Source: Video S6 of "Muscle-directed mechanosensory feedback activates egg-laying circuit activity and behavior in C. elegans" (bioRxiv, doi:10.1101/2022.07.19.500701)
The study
The authors apply mechanical stimuli to adult C. elegans hermaphrodites, by injecting fluid into the gonad or prodding with a glass probe, and record calcium in cells of the egg-laying circuit.

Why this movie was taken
It belongs to the direct prodding experiments. A worm expressing GCaMP5 (calcium reporter) and mCherry (reference) in the vulval muscles (vm) is immobilised in halocarbon oil on an agarose pad. A blunt glass probe (outlined in cyan) prods the posterior but not the anterior vulval muscles for 1 s; in the protocol a motorised stage moves the worm against the stationary probe. Brightfield is grey. The legend lists mCherry magenta and GCaMP5 green, but the frames carry a low (blue) to high (red) calcium colour scale. Red traces plot vm calcium for prodded (top) and unprodded (bottom) muscle; white bars mark the prod. Recordings were made at 20 frames per second; this movie's playback speed is not stated. No clock or scale bar is visible.

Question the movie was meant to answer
Does calcium in the vulval muscles change when they are prodded, and if so when and in which muscles?

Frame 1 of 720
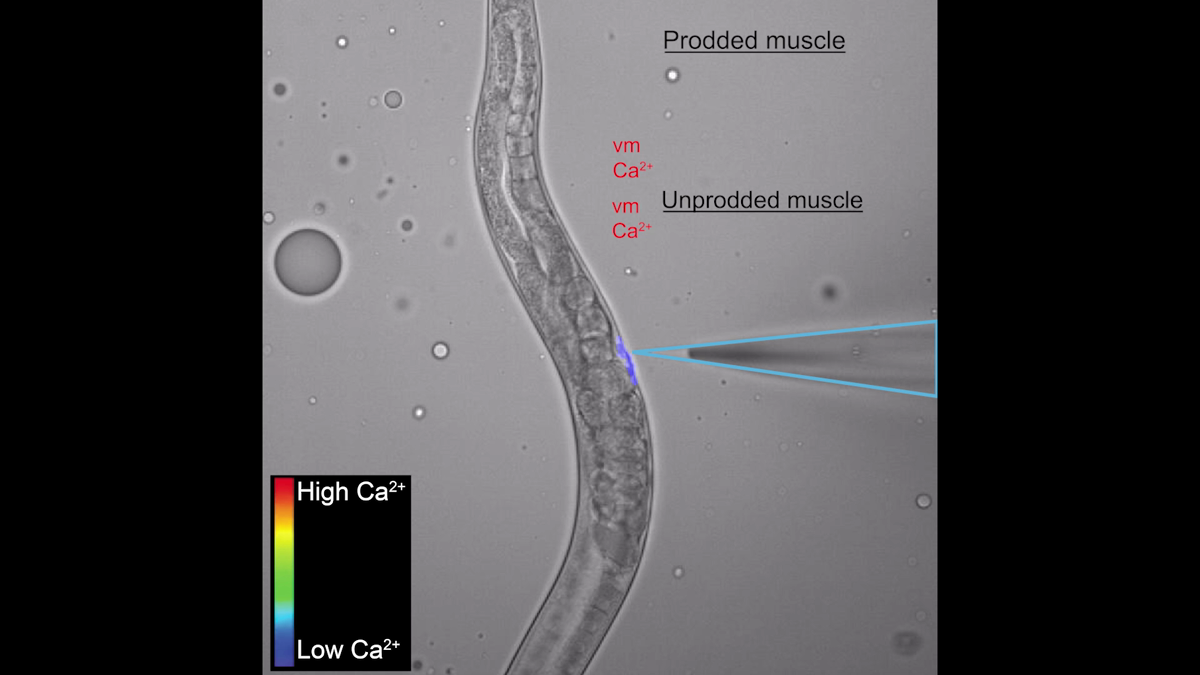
The vulval muscles are at rest, with low calcium and no prod yet. They form a small patch on the ventral body wall, beside a uterus packed with embryos, and their GCaMP5 signal sits uniformly at the low end of the calcium scale. No trace or prod bar has begun. The drawn outline of the probe reaches the vulva, but the body wall carries no dent, so the muscles are not being pressed, although light contact cannot be excluded.

From other work, anterior and posterior sets of vm1 and vm2 cells flank the vulval slit and pull it open. HSN motor neurons release serotonin and neuropeptides that make the muscles excitable, VC neurons also synapse on vm2, and gap junctions couple the muscle cells. Calcium entering through voltage-gated channels drives contraction; an egg normally leaves when anterior and posterior muscles contract together, whereas weaker twitches can stay local (PMC5142809). A full uterus alone therefore does not keep these muscles active, as this frame shows.

The prod will deform only the posterior muscles, leaving the anterior ones as an internal comparison. A rise confined to the prodded side would favour local mechanical activation; a rise in both would suggest spread through muscle coupling, neurons or transmitted strain. Because the worm will move, the mCherry reference helps separate calcium changes from focus shifts.

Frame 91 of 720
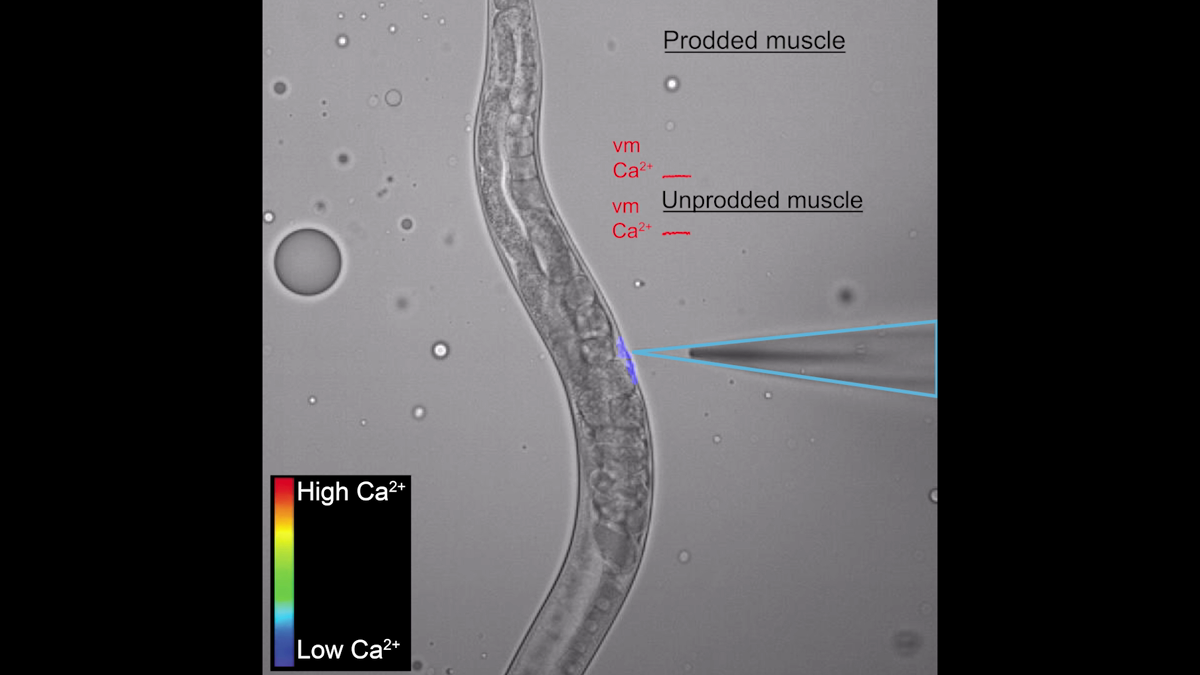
The vulval muscles stay quiet before the prod. Both calcium traces have now begun and run almost flat, and the anterior and posterior muscles both remain at the low end of the calcium scale, with no twitch visible at the vulva. The body wall is undented and no prod bar has appeared, so the posterior muscles have not yet been pressed.

This gives both muscle groups a matched resting baseline. Being immobilised, with embryos filling the uterus, is not enough to trigger a calcium transient here, probably because the motor neurons are providing too little excitatory drive to bring the muscles to threshold. The stretch is short, so it cannot rule out occasional spontaneous twitches, but a sharp rise timed to the prod would stand out clearly against it.

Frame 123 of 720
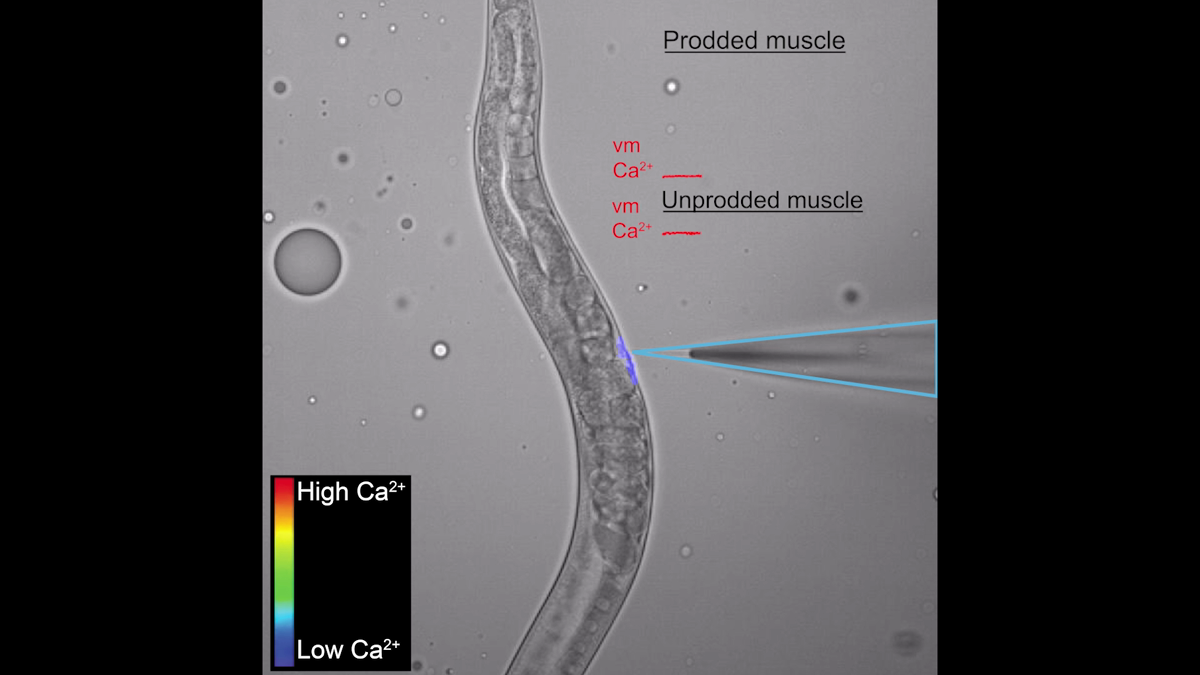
The vulval muscles remain at rest: anterior and posterior groups both hold low calcium, their traces lengthen without a deflection, and neither the vulva nor the body wall moves. The probe still has not pressed the posterior muscles and no prod bar has appeared, so this extends the unstimulated baseline.

The steady level means that any calcium leaking into these cells is balanced by pumping and buffering, with no net rise large enough for GCaMP5 to report. It also suggests that the circuit is in its inactive state, in which, from other work, HSN is largely silent and the muscles show at most sparse, weak twitches; the neurons are not imaged here, so that is an inference. The longer quiet stretch makes a chance coincidence between a spontaneous transient and the coming prod somewhat less likely.

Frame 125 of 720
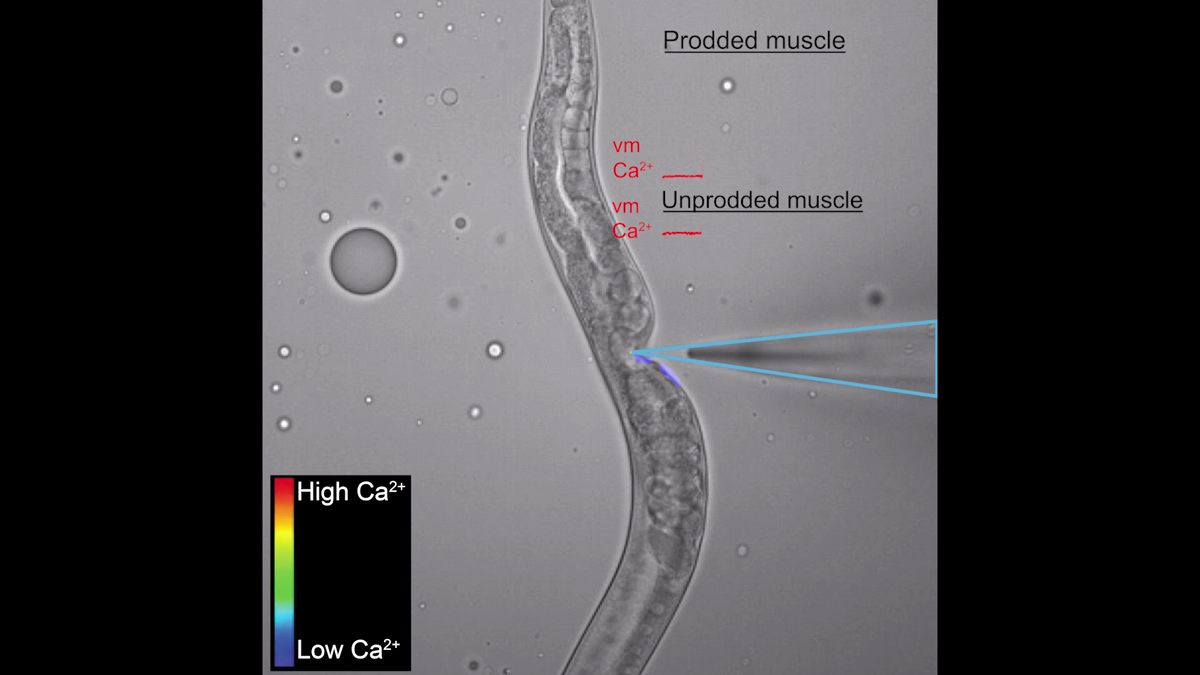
The prod has begun: the probe drives a deep pit into the ventral body wall at the vulva, straining the posterior vulval muscles before any clear calcium response appears. The muscle patch next to the tip is folded into the pit, while the other lies stretched along its shoulder, so the unprodded side is probably not strain-free. About a quarter of the muscle signal seen at rest has dropped out of view, so part of the prodded muscle is probably hidden in the fold. The embryos shift away from the pit, showing that the force also reaches the uterus. Both muscle groups still report low calcium wherever they are visible and both traces remain flat; a tiny higher-calcium speck at the tip is too small to count as a response while the tissue is moving.

Indentation arises within a frame or two, so deformation precedes any global calcium rise. Channel opening, calcium entry and GCaMP5 binding probably need longer than this interval to give a detectable signal.

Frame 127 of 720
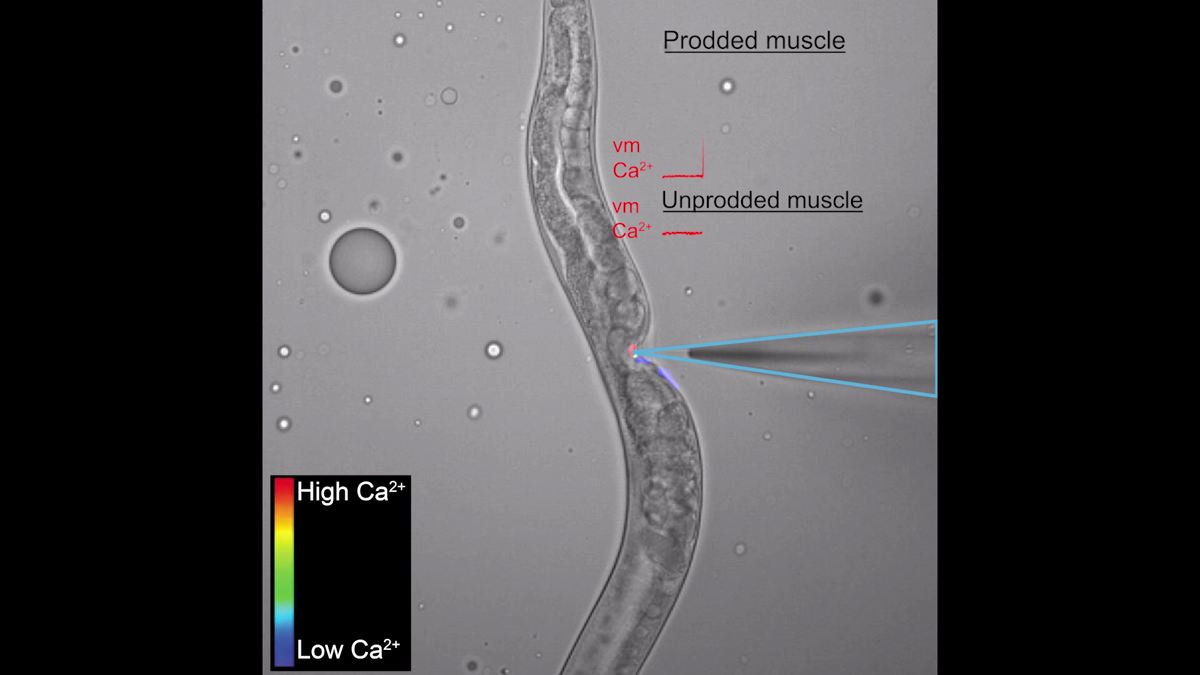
The prodded vulval muscles have begun to load with calcium while the unprodded group stays at rest. Within two frames of the first visible indentation, a small patch at the probe tip reads at the top of the calcium scale and the prodded trace starts to climb almost vertically. The muscle along the pit's shoulder remains low and its trace is flat, although it is also bent.

The response therefore begins at the site of greatest strain, which favours local activation over a shared neural command, though local transmitter release is not excluded. Stretch probably depolarises the muscle, directly or through mechanosensitive channels, and voltage-gated channels then amplify calcium entry; membrane damage is another possible source. Coupling has not visibly spread the signal yet. The active patch appears where no muscle was visible at first indentation, so its abrupt start is partly tissue coming into view, and persistence matters.

Correction: the speck at the tip was probably the onset of this response. Two low patches remain, one just beside the tip and one along the shoulder; the near one may still belong to the prodded muscle.

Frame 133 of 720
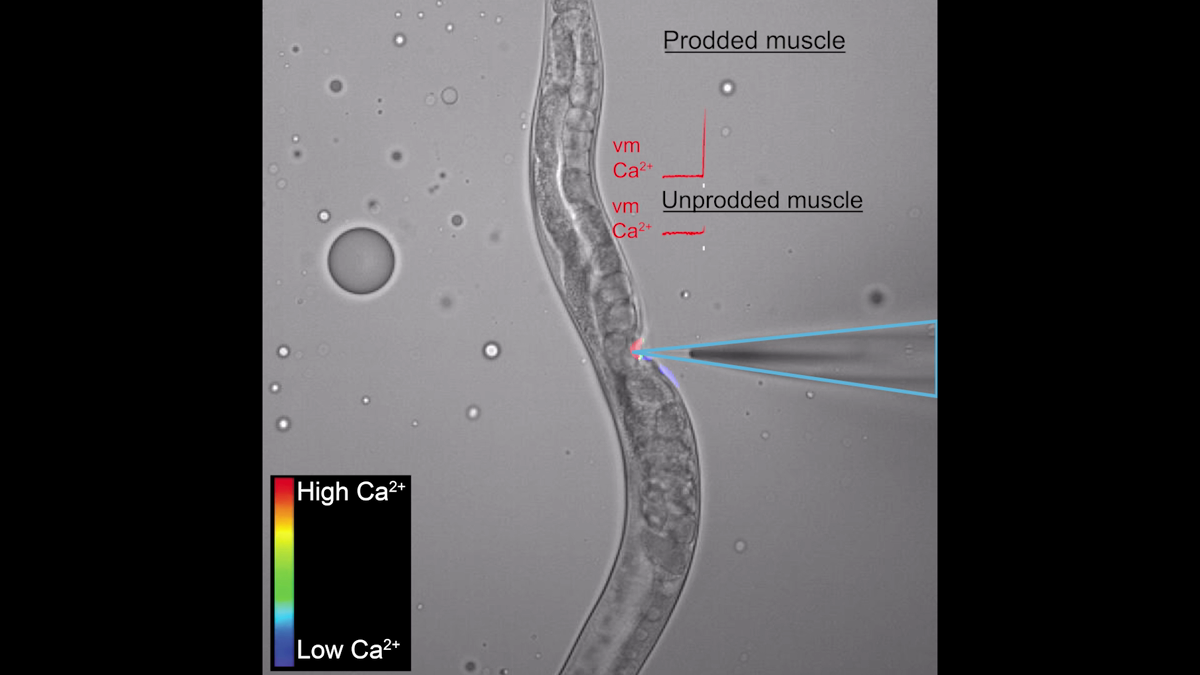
The prodded vulval muscles are sustaining and enlarging their calcium response: their trace climbs steeply for about a third of a second, and the high-calcium region at the probe tip doubles in area as it grows along the pit wall and the prod bar appears. Persistence over several frames makes a pure motion artefact less likely. Beside the tip, the near low-calcium patch shrinks to about half as the active region advances, so calcium is probably spreading through the strained cells as voltage-gated channels keep admitting it, although the pit's changing shape may also hide or expose muscle.

The body wall and embryos on the prodded side are shifting and the bulge beside the tip flattens, so the strain is being redistributed. Muscle contraction could contribute, but movement against the probe would look similar.

The muscle along the shoulder still reads low, yet the unprodded trace has just turned slightly upward. This may be weak activation through gap junctions, shared neurons or transmitted strain, or bright signal from the adjacent muscle entering its measured region. For now the response remains strongly biased toward the prodded muscles.

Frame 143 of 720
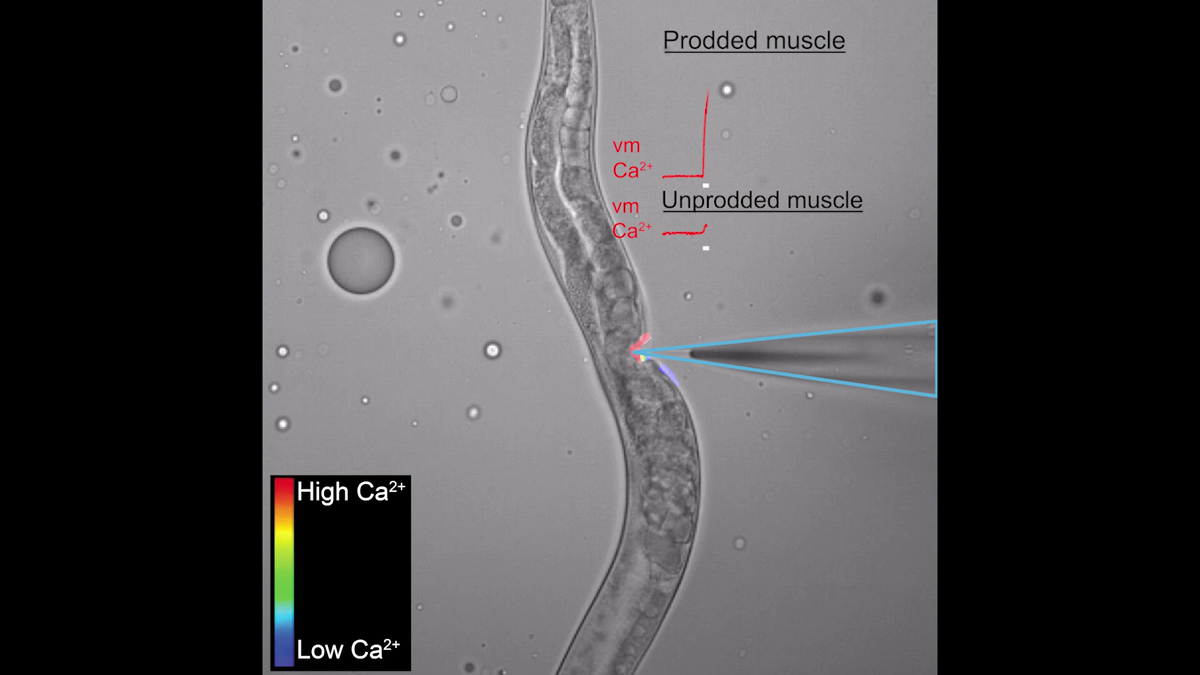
The prodded vulval muscles are still gaining calcium while the probe stays pressed in, but more slowly: after its near-vertical onset their trace climbs on a gentler slope, and the high-calcium region lengthens along the body wall away from the tip. Entry therefore still outpaces pumping and buffering. The fast phase probably reflects channels opening together, and the slower one continued entry, spread within the strained cells and lag in GCaMP5. Tissue shifting beside the pit may also reveal more muscle, so the longer patch is not proof of spread, and it gives no clear sign of shortening.

At the pit's edge next to the tip, intermediate calcium is taking over the near low patch, which halves again, while the muscle farther along the shoulder stays low and keeps its extent. The intermediate spot is therefore most likely the vulval end of the prodded muscle rising later than its strained core, not the unprodded group being recruited.

The unprodded trace has made only a small step, about a tenth as high as the prodded rise so far if the two are drawn to the same scale, and is already levelling off. Weak coupling, transmitted strain or signal from the bright neighbour could each account for it. Strong, sustained activation remains confined to the prodded side.

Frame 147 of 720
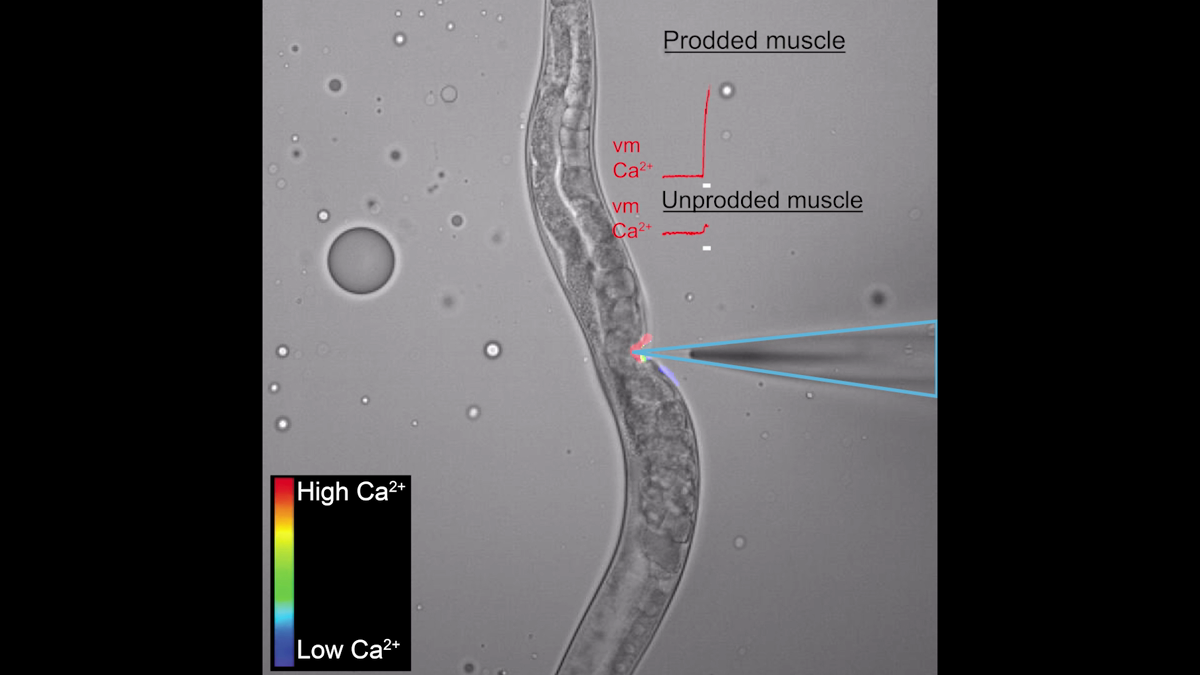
The prodded vulval muscles are still gaining calcium while the probe keeps the pit pressed in. Their trace keeps climbing, rising by nearly a tenth in about a fifth of a second, with no further slowing, so entry continues to outpace removal. Sustained strain is probably keeping some entry pathway open, although GCaMP5 lag would also carry the signal upward after entry eased. The region at the top of the calcium scale hardly lengthens now, but the low patch beside the tip has almost gone, so the rise is reaching the vulval end of the prodded muscle.

The unprodded group gains nothing more: its trace stays levelled after the small step, and the muscle along the shoulder remains low. High calcium next door has therefore not recruited it during the prod, so any coupling is too weak here to bring it to threshold this quickly. No egg emerges, which fits, from other work, the need for both groups to contract together (PMC5142809).

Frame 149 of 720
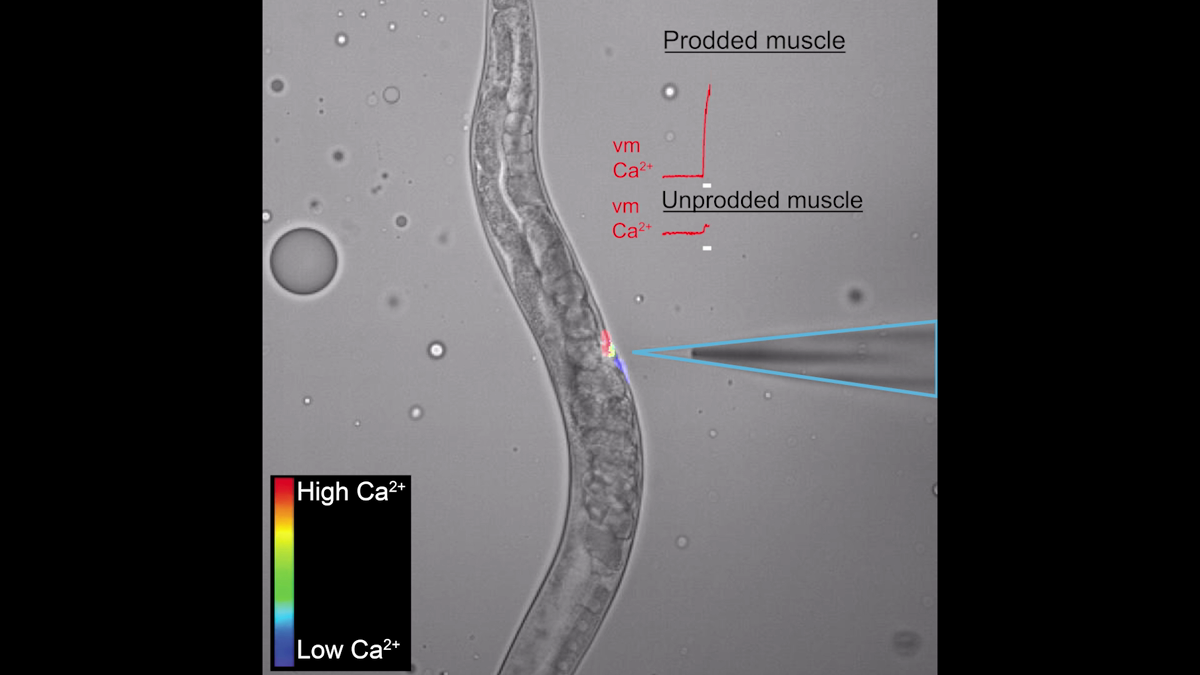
The prod has ended, and the prodded vulval muscles keep their calcium high after the strain is released. As the worm is withdrawn from the probe, the pit disappears within one or two frames and the embryos settle back. This recoil is probably driven by the elastic cuticle and internal pressure, leaving only a shallow dip near the vulva. The prodded patch still reads mostly at the top of the calcium scale and its trace edges to its highest level yet, so the signal is not just an optical effect of folded tissue. One or two frames cannot show whether entry continues, because calcium removal and GCaMP5 decay are probably slower than the recoil.

The unprodded group lies relaxed beside it, still low, with its trace near the small step, so release itself triggers no visible response there. With the tissue unfolded, only one low patch remains, matching the muscle that lay along the shoulder; the intermediate-calcium zone adjoins the active patch at its vulval end and so belongs to the prodded side.

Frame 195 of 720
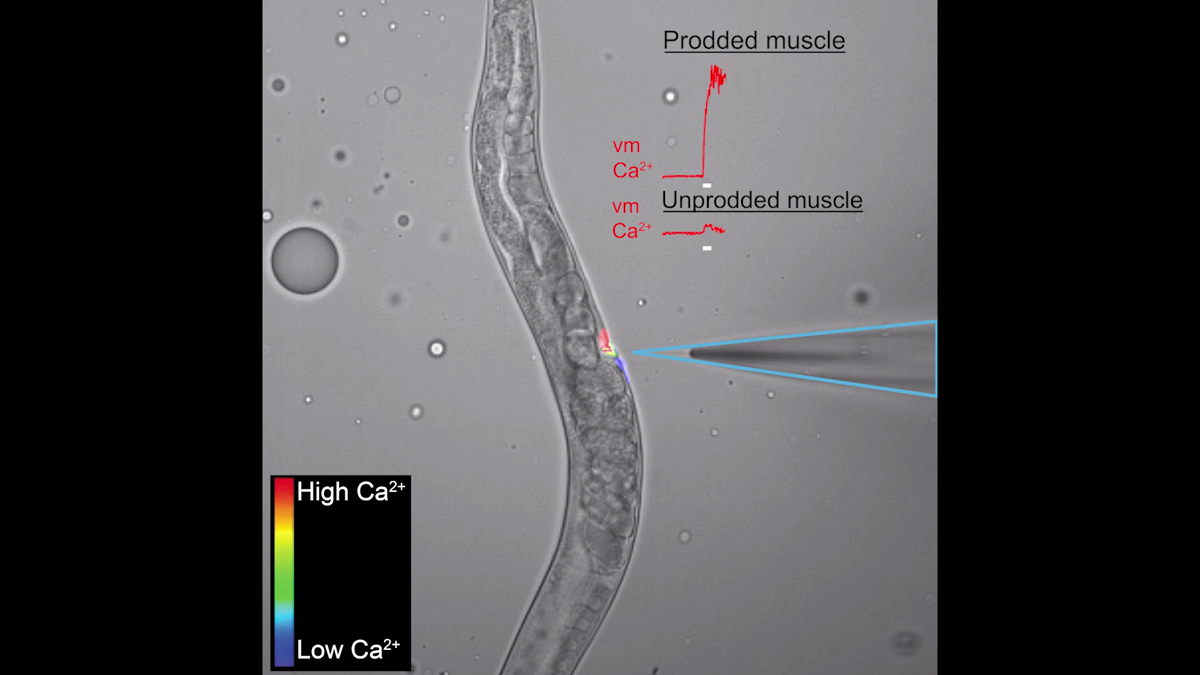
The prodded vulval muscles keep gaining calcium after the strain is gone. Their trace steps up by about a fifth within roughly 0.2 s of release, then holds a high, jittery plateau for roughly two seconds, judging by the length of the 1 s prod bar. The rise from first indentation to plateau thus took a little over a second, with half of it passed in about a third of a second. Part of the step at release may come from muscle unfolding into view. Stretch therefore triggers the response but need not be maintained: voltage-gated entry, calcium release from internal stores or slow resealing of strained membrane could sustain it, with slow GCaMP5 decay adding to its length. The jitter swings by a tenth or more of the rise between neighbouring frames, probably faster than GCaMP5 can follow, so it may be noise in a near-saturated ratio rather than separate twitches.

The unprodded group drifts back almost to baseline while its neighbour stays high. Its small step thus may be tied to deformation, through transmitted strain or tissue shifting into its measured region, rather than to steady coupling. Embryos resettle beside the vulva, but no egg emerges.

